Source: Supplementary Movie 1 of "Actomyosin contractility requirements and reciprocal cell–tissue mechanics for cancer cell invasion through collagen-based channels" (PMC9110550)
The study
The authors cut straight, open microtracks of defined width into a dense fibrillar collagen gel (6 mg/ml) with a two-photon laser, seed human HT1080 fibrosarcoma cells at the track entrances, and study migration in the tracks and the role of actomyosin contractility.

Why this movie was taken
It shows cells in wide tracks (pre-set 20 µm) without contractility inhibitor; the MMP inhibitor GM6001 was used in all experiments to limit collagen degradation. Cells carry red and green fluorescent markers (the lines used have a cytoplasmic marker in one colour and a nuclear histone-2B marker in the other; which lines appear here is not stated). White/grey is confocal reflection from collagen; the ablated track gives little signal. There are two regions, upper and lower, each with a merge above and reflection alone below. The box marks ROI1; the cyan arrowhead is not explained. Confocal stacks were taken every 4 min; the clock runs 0 to 196 min. Scale bar 25 µm.

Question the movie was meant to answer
How do the cells move in the tracks, and does the collagen track wall change over time, and if so where and how?

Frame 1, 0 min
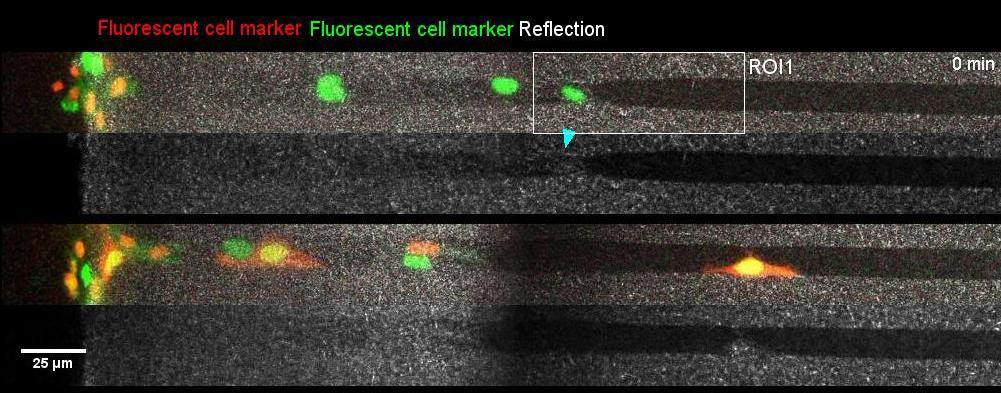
The system is human HT1080 fibrosarcoma cells invading a dense collagen I network along paths cut by laser. In other work, these mesenchymal cells grip fibrils through integrins, extend actin-driven protrusions, and use myosin II to pull on the matrix and bring the nucleus forward. With GM6001 limiting MMP proteolysis, the cells should depend mainly on existing space and on pushing or pulling the walls. The movie tests whether a wall that is not being digested is a passive guide or is reshaped by contractile cells.

Cells already occupy both tracks at the start, some roughly 190–260 µm from the entrance, where others remain clustered. In the lower track, the farthest cell is bipolar and spindle-shaped along the track axis, with a compact nucleus in a cytoplasm that tapers both ways, as expected for mesenchymal migration. Farther along the upper track only compact, probably nuclear, signals show, so those cell outlines are unknown.

The collagen is not uniform along the tracks. Ahead of the upper leading cell the lumen is clear, but it tapers to a tip at that cell and is barely distinguishable behind it. The lower lumen is pinched, with bright reflection, beside the spindle cell. Earlier cell pulling may have drawn the walls inward, but incomplete ablation or a track leaving the focal plane could also explain the lost lumen; later frames must decide. The open lumen measures only about 11 µm by the scale bar against a pre-set 20 µm, so the bar may understate true lengths and speeds nearly twofold.

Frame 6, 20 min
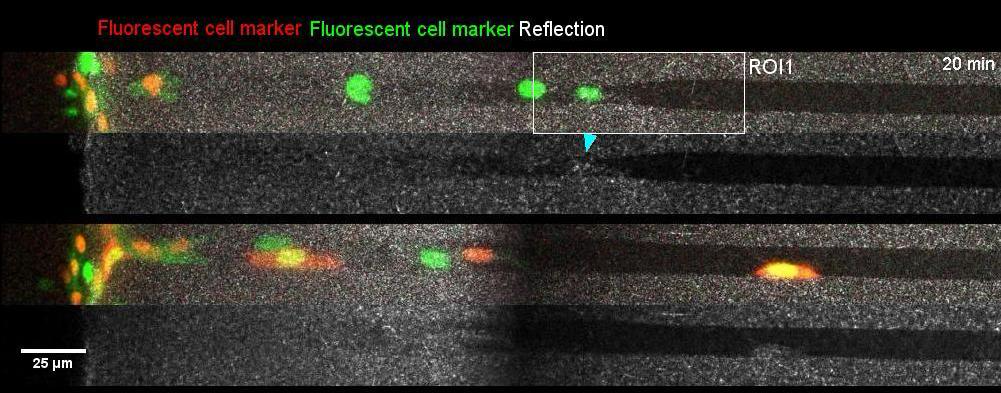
The cells are advancing while actively pulling on the walls, and the walls deform as they pass. In the upper track, the leading nucleus moves only about 6 µm, yet the closed tip of the lumen shifts roughly 12 µm farther in, so collagen now occupies space that was open ahead of it. Because this closure progresses with the cell, incomplete ablation is unlikely; inward pulling, probably by integrin-anchored front protrusions under myosin II tension, fits better, although those protrusions are not visible.

The lower spindle cell gives the clearest sequence. By 8–12 min its rear is broad and bright collagen spans the lumen beside it. From 16 min the cell shortens against one wall and the bridge breaks down, and by 20 min more than half of the lumen width is open again, leaving a bump under the cell. This suggests adhesion release and elastic recoil, so that pinch is at least partly reversible.

Behind it, two neighbouring cells shift from side by side to single file as one nucleus advances about 20 µm, the other about 6 µm.

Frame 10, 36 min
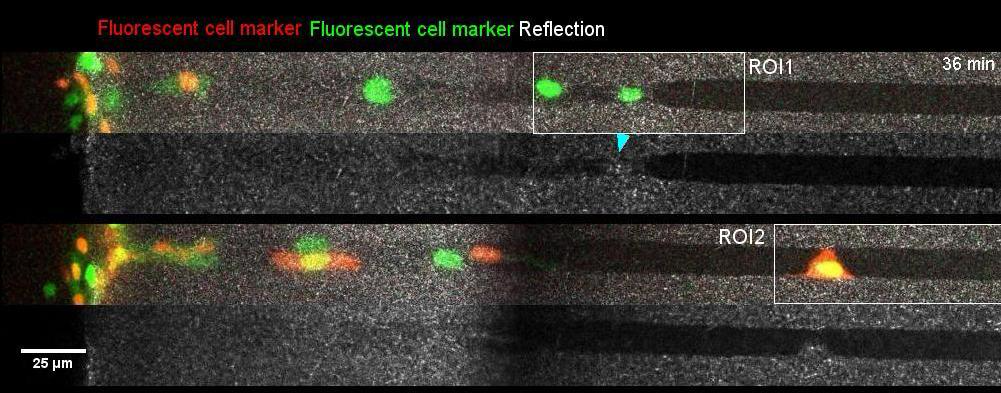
The two leading cells now move at about 1 µm/min, and each carries a local wall deformation with it. In the lower track, the spindle cell's nucleus advances roughly 17 µm, and the collagen bump, just behind the nucleus, travels about as far. The wall it leaves looks nearly flat again, supporting largely elastic pulling that relaxes as adhesions release. From 28 min this cell changes from lying flat on one wall to a triangle whose apex reaches toward the opposite wall, probably to attach there; clear inward pulling of that wall is not yet visible.

In the upper track, the leading nucleus moves about 16 µm and the closed lumen tip about 10 µm, so the nucleus catches up with the pinch, and bright collagen travels beside it. A fibre crossing the lumen ahead barely shifts, so deformation stays local. Faintly darker space behind the cell hints at partial reopening.

In the lower track, a faint, thin process reaches into open lumen ahead of the slower pair, probably a protrusion from its front cell.

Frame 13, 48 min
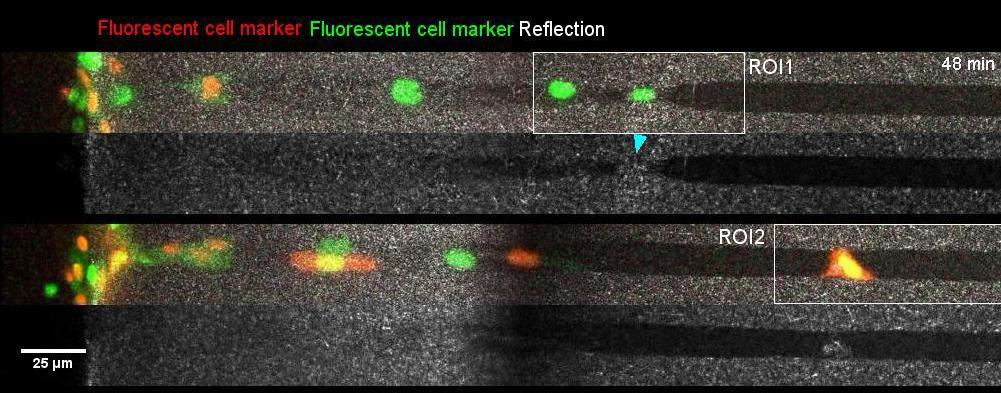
The leading cells slow down but keep pulling, so each local wall deformation travels with its cell. In the upper track, the leading nucleus advances about 5 µm, roughly 0.4 µm/min, while the closed lumen tip moves about 7 µm. A denser patch of bright collagen builds up around the nucleus, which looks slightly flattened. The cell is probably gathering fibrils ahead faster than it moves its nucleus through the narrowing it has made.

In the lower track, the triangular cell moves about 8 µm and its nucleus turns obliquely across the lumen. The collagen bump keeps pace, rising farther inward as an arch almost directly beneath the nucleus, so the cell still holds and lifts that wall where its body is thickest. The opposite wall stays flat, with no sign of strong pulling there.

Behind it, the pair separates: the front nucleus, briefly elongated, moves about 14 µm and the follower about 5 µm. The faint process stays ahead of the front nucleus, supporting its assignment to that cell.

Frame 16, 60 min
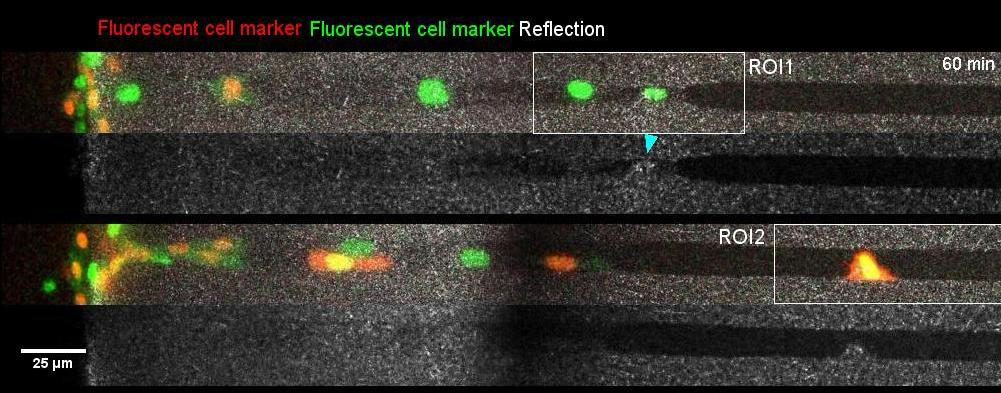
The leading cells keep dragging wall deformations forward at about 0.4–0.6 µm/min. In the upper track, the leading nucleus and closed lumen tip each advance about 5 µm, with bright collagen fibres still gathered beside the nucleus. Behind it a narrow dark lumen is now clear, about 5 µm wide, so the wall has partly recovered in its wake. The next nucleus moves slightly faster, about 7 µm, and carries a closure of its own: the lumen is lost at that nucleus yet visible as a dark channel both ahead of it and behind it. A second cell is therefore probably also pulling the walls in, although the collagen there is much less bright than at the leader.

In the lower track, the triangular cell and its collagen bump move about 7 µm together. Its nucleus turns more upright as the cell spreads a broad base on the bumped wall and points its apex across the lumen. The wall left behind is nearly flat again, while the opposite wall remains straight, so traction is probably strongest at the base.

The front cell of the following pair is fastest, its nucleus moving about 15 µm against 6 µm for its follower. Clear lumen now starts farther ahead of it, possibly another inward pull, although reflection there is dim.

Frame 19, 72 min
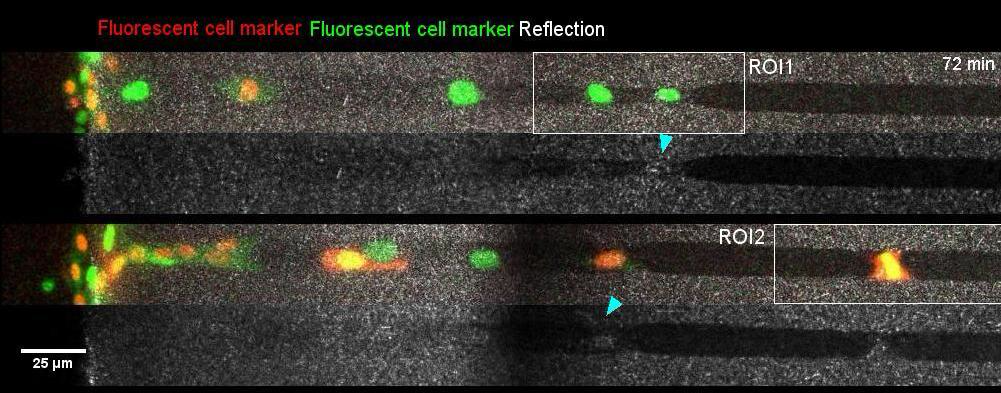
The lower leading cell now grips both walls and pulls them together. Its apex has spread against the opposite wall, turning the triangle into a form broad at both ends. By 68 min bright collagen bridges the lumen, which tapers toward the bridge from both sides, and it still does at 72 min. This supports the earlier guess that the apex would attach, probably through integrin adhesions with myosin II tension between the two ends. The nucleus still advances about 8 µm, so traction on both walls has not stalled the cell.

Behind it, the front cell of the former pair stays fastest, its nucleus moving about 18 µm while the lumen tip ahead shifts only about 5 µm. Bright fibres now gather beside this nucleus, strengthening the suspected inward pull. Its follower lags at about 4 µm.

In the upper track, the leading nucleus and pinch advance together by about 4–5 µm, and the next two nuclei by about 8 and 12 µm. The second cell's closure moves along with its nucleus, so both front cells deform the wall; the leader, with the brighter, denser collagen, is the slower of the two.

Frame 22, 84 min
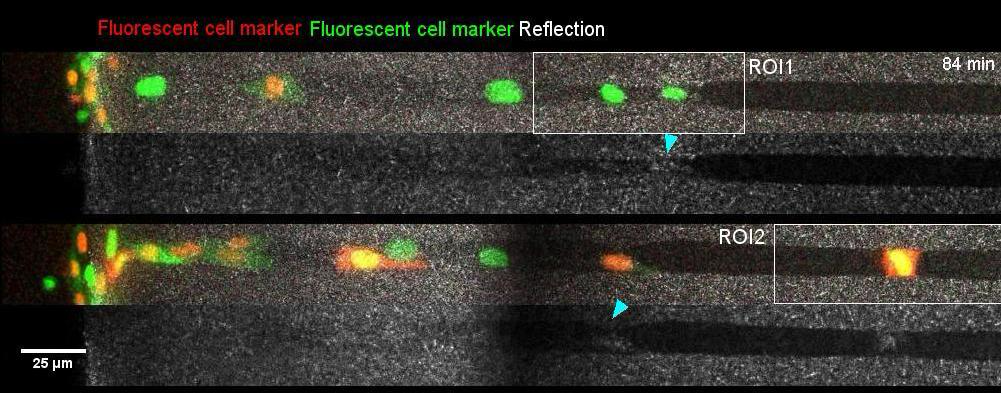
The cells in front, which are deforming the walls, slow down, while a cell farther back closes in. In the upper track the leading nucleus and the pinch creep forward together by only about 2–3 µm, and the second nucleus moves about 5 µm. The third moves about 15 µm and lengthens slightly along the track. This supports the idea that the leader carries the mechanical load.

In the lower track, the front cell of the former pair drops from the fastest to about 3 µm, with its nucleus beside the gathered collagen at the lumen tip. Its cytoplasm reaches past the nucleus as a thin process along one wall of the open lumen. Probably the protrusion anchors ahead while the nucleus is held up in the narrowing.

The lower leader moves about 4 µm and fills out from a waisted form to a compact block spanning the lumen. Its collagen bridge travels with it and widens from a peak into a diffuse band, so it still holds both walls, perhaps through broader adhesions.

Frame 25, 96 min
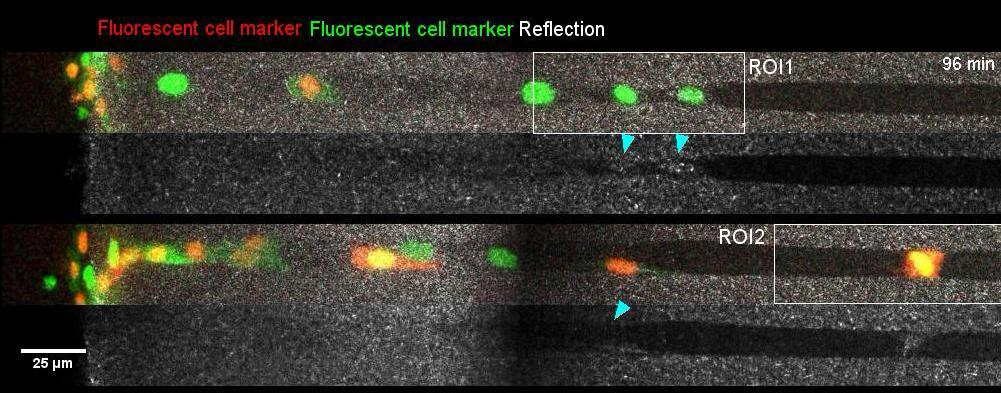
The second upper cell tightens its hold on the wall. From 92 min bright collagen appears beside its nucleus, and the channel that had been 8–9 µm wide behind it shrinks to a few micrometres, while a thin dark gap remains between it and the leader's pinch. The space opened in a leader's wake can therefore be drawn in again by a follower. The leader speeds up slightly, its nucleus moving about 6–7 µm and its pinch about 5 µm; the third nucleus gains about 13 µm and is closing the gap, so it may share in narrowing the wall behind the second.

The lower leader doubles its pace to about 8 µm. Its block shape becomes waisted and skewed, and the diffuse collagen band sharpens into a thin oblique bridge that moves with it, probably fibrils stretched between unevenly advancing adhesions on the two walls.

Behind it, the nucleus held at the narrowing moves only about 2 µm, although its process still reaches ahead. Gathered collagen beside it looks fainter, perhaps from partial relaxation.

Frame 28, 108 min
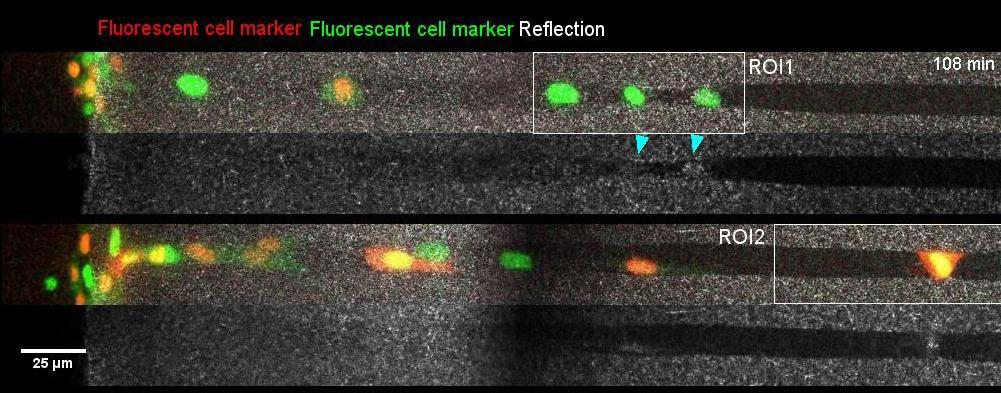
The lower-track cell that was held up moves again, and the wall beside it lets go as it does. Collagen first rises at its nucleus once more around 100–104 min as the first longer steps begin, then sinks by 108 min while the nucleus gains about 8 µm in all, with steps lengthening to about 1.1 µm/min. It settles along one wall with its process still ahead, and lumen is discernible beside and behind it. Dim reflection there calls for caution, but the order fits a pull followed by adhesion release.

The lower leader gains about 7 µm but brakes to about 0.2 µm/min in the last step, turning into a triangle with a broad base on one wall and a narrow apex at the other. The collagen bridge travels with it but looks patchier and less oblique, so the cell still links both walls, perhaps with weaker grip at the apex.

In the upper track, the leader and its bright collagen advance about 6 µm, the second nucleus only 3–4 µm. The dark lumen between them lengthens but stays narrow, so recovery behind the leader is partial while the wall stays closed around the second nucleus. The third, larger nucleus gains about 9 µm, still catching up.

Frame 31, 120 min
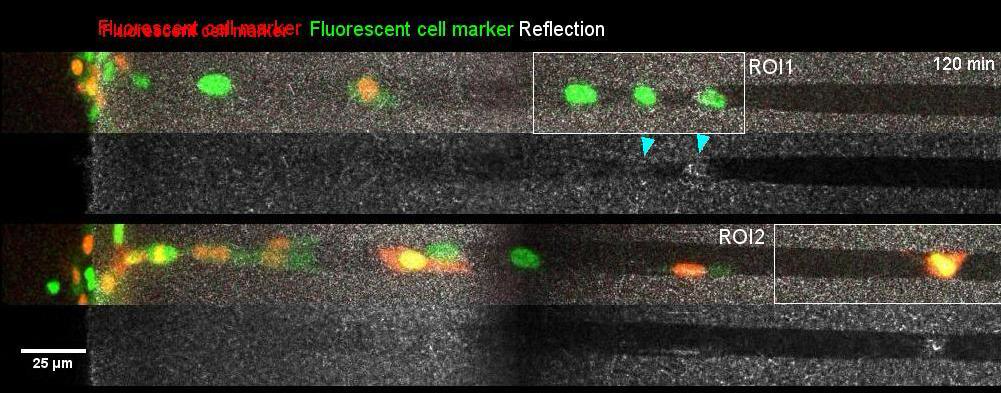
The leaders, each tied to gathered collagen, nearly stall, while the cell freed from its narrowing runs. That lower-track cell's nucleus gains about 18–19 µm, in steps that lengthen to about 1.8 µm/min. Its nucleus stretches along one wall beside a bright collagen streak, while most of the lumen stays open, so its fastest steady run comes with little inward bending of the wall. The process shortens into a compact lobe just ahead of the nucleus, so the cell body is probably being pulled up to its front anchorage. Its follower gains only 3–4 µm.

The lower leader moves about 1 µm. It briefly extends rearward along its base wall, then becomes compact, and its collagen bridge condenses into bright spots nearer that wall. This fits a weaker apex grip, though release is not clear.

In the upper track, the leader advances about 2 µm and its nucleus tapers toward open lumen, with a coarser, brighter collagen mesh around its rear. It may be starting to pass its pinch. The second nucleus gains about 4 µm and the third about 7 µm, so the cells keep closing up.

Just inside the lower entrance a cell rounds up and its chromatin condenses into a narrow plate across the track by 120 min. This is a cell entering mitosis, at metaphase.

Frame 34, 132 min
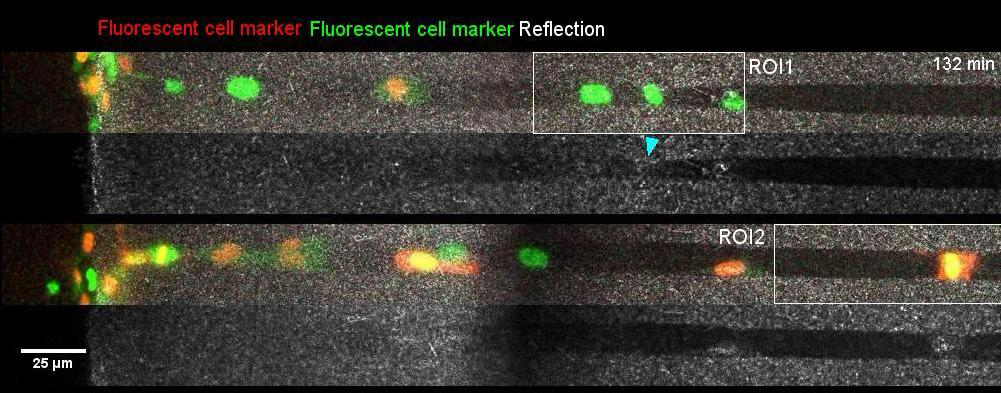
The upper leader breaks out of its near-stall, and the wall reopens behind it. Its nucleus gains about 8–9 µm along one side of the lumen, with bright collagen still at its rear and flank, so it is dragging its pinch rather than simply slipping past it. The dark lumen behind becomes longer and clearer, crossed by a thin oblique fibre by 132 min, probably a fibril left stretched as adhesions released. The second nucleus moves only about 3 µm, tilts and narrows, with the wall still drawn in around it; the third gains about 6 µm.

In the lower track, the running cell covers about 16 µm, but its steps shorten as collagen rises into a bump beside its nucleus. It is probably gripping and pulling that wall again.

The lower leader advances about 3–4 µm and spreads at both ends. Bright collagen again spans the lumen, so the suspected weakening of its apex grip was temporary at most.

The dividing cell near the lower entrance stays rounded, its metaphase plate still lying across the track.

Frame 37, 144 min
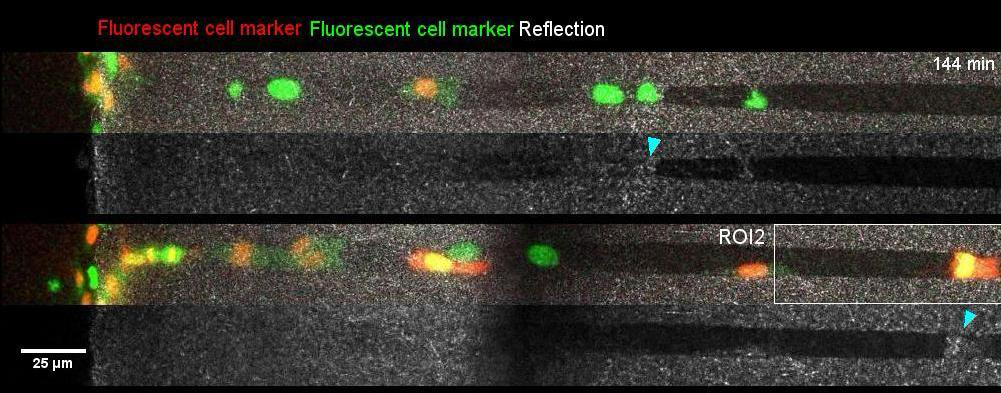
The upper track now shows wall recovery most clearly, and also its limit. The leader's nucleus advances about 9 µm, and its pinch moves with it, thinning to a narrow collagen bridge at the nucleus. Behind this bridge the lumen reopens to about 7–8 µm, whereas the same stretch was about 12 µm wide before the cell approached. Much of the wall therefore recoils, but roughly a third of the width is still missing, from lasting rearrangement of fibres or from the second cell still pulling. That cell makes no net advance and even slips back about 2 µm: its nucleus shifts from tilted and narrow to rounder, with bright collagen around it and a blunt end to the reopened lumen. It probably still holds the wall inward, while the third nucleus gains about 5 µm and almost touches it.

In the lower track, the running cell slows from about 1.1 to 0.3 µm/min as its bright collagen fades and the bump lowers by about a third. Losing grip could reduce its traction, although it also ran fast with little bump.

The lower leader gains about 4–5 µm, its cytoplasm extending ahead and leaving the nucleus toward the rear. The bridge follows and broadens, so both walls remain held.

Near the lower entrance, the metaphase plate splits by 144 min into two chromatin masses about 8–9 µm apart along the track. The cell has entered anaphase, so division proceeds within the track.

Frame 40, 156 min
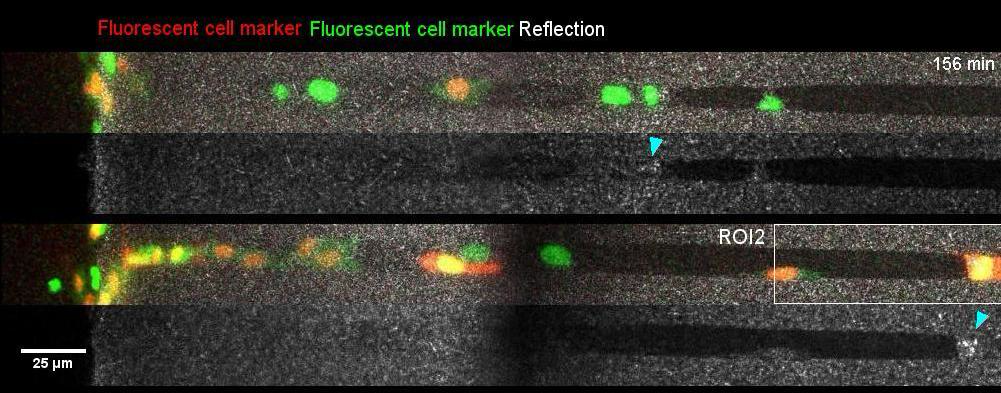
Trailing cells in the upper track close up behind a slow, load-bearing pair. The leader and its thin collagen bridge advance together by about 5 µm, and the reopened lumen behind stays open, at about 7–9 µm. The second nucleus narrows and gains only about 1 µm, with collagen still drawn in around it; the third gains about 3 µm. The three cells farther back cover roughly 12–17 µm.

In the lower track, the running cell regains speed, covering about 12 µm with its process reaching ahead, while collagen beside its nucleus stays a low, broad bump that does not grow. Its speed can therefore rise without a larger inward pull, so traction along the wall or front protrusion must suffice here. The lower leader gains about 7 µm, flares against both walls, and compacts its bridge into bright spots near the nucleus. The lumen just behind remains nearly full width, so recoil there is local and prompt.

Near the lower entrance, the two daughter chromatin masses of the dividing cell stay apart, as expected after anaphase. A little farther in, another nuclear signal resolves into two, moving about 12 µm apart. It already looked two-lobed before they overlapped and formed no plate, so these are probably two cells passing, not a second division.

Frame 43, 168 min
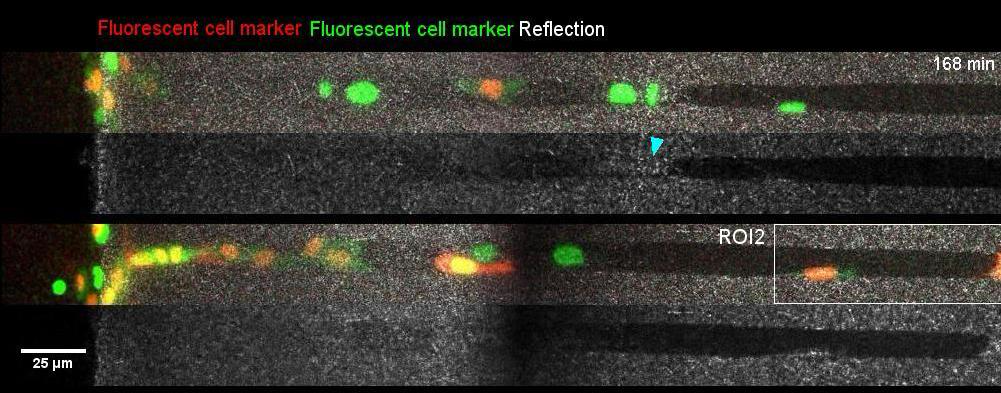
The upper leader lets go of the wall it had pinched, and the lumen reopens. Its thin collagen bridge fades by 160 min and is gone by 164 min, leaving one continuous dark lumen with only a shallow narrowing. Such rapid recovery fits adhesion release and elastic recoil, although the channel behind the cell settles at about 8–9 µm and does not regain its earlier 11–12 µm. The nucleus flattens along one wall and gains about 8–9 µm, so the cell probably now crawls on one side. The second nucleus barely moves, yet the closed lumen end ahead of it advances about 5 µm, with bright fibres around it. This cell probably pulls in collagen ahead without bringing its nucleus forward. The third gains about 3 µm; the three cells farther back gain about 13–17 µm.

In the lower track, the running cell accelerates, covering about 15 µm with its process ahead and a low wall bump moving beside it. The leader is leaving the field, and the lumen behind it extends about 10 µm at nearly full width, again showing prompt recovery.

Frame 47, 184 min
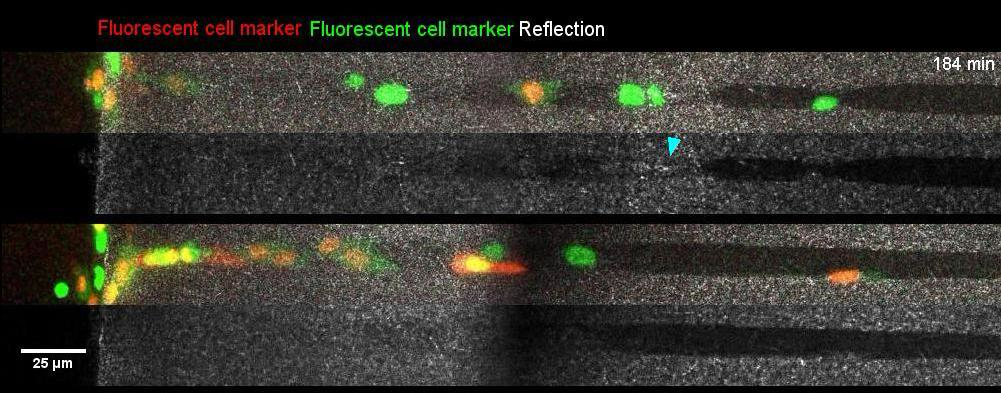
The upper leader grips the wall again after its release. Its nucleus gains about 12–13 µm and turns from flattened along one wall to rounder and oblique, while the lumen narrows beside it from 176 min to a waist of about 3–5 µm by 184 min. Release was therefore one phase of a cycle of pulling, recoil and re-attachment. Behind it, the second nucleus gains only about 1 µm, yet the closed lumen end ahead shifts about 10 µm and bright fibres fill the gap. This strengthens the idea that the cell gathers collagen through front adhesions faster than it can bring its nucleus through. The third nucleus now abuts it; those farther back gain about 11–16 µm.

In the lower track, the running cell advances about 8 µm by 176 min as its wall bump rises, then nearly stalls as the bump flattens. Here traction and movement fail together, which would fit loss of grip, although a cell that stops for another reason might also stop pulling. The leader has left, and the lumen behind it remains open with nearly straight walls, consistent with largely elastic recovery.

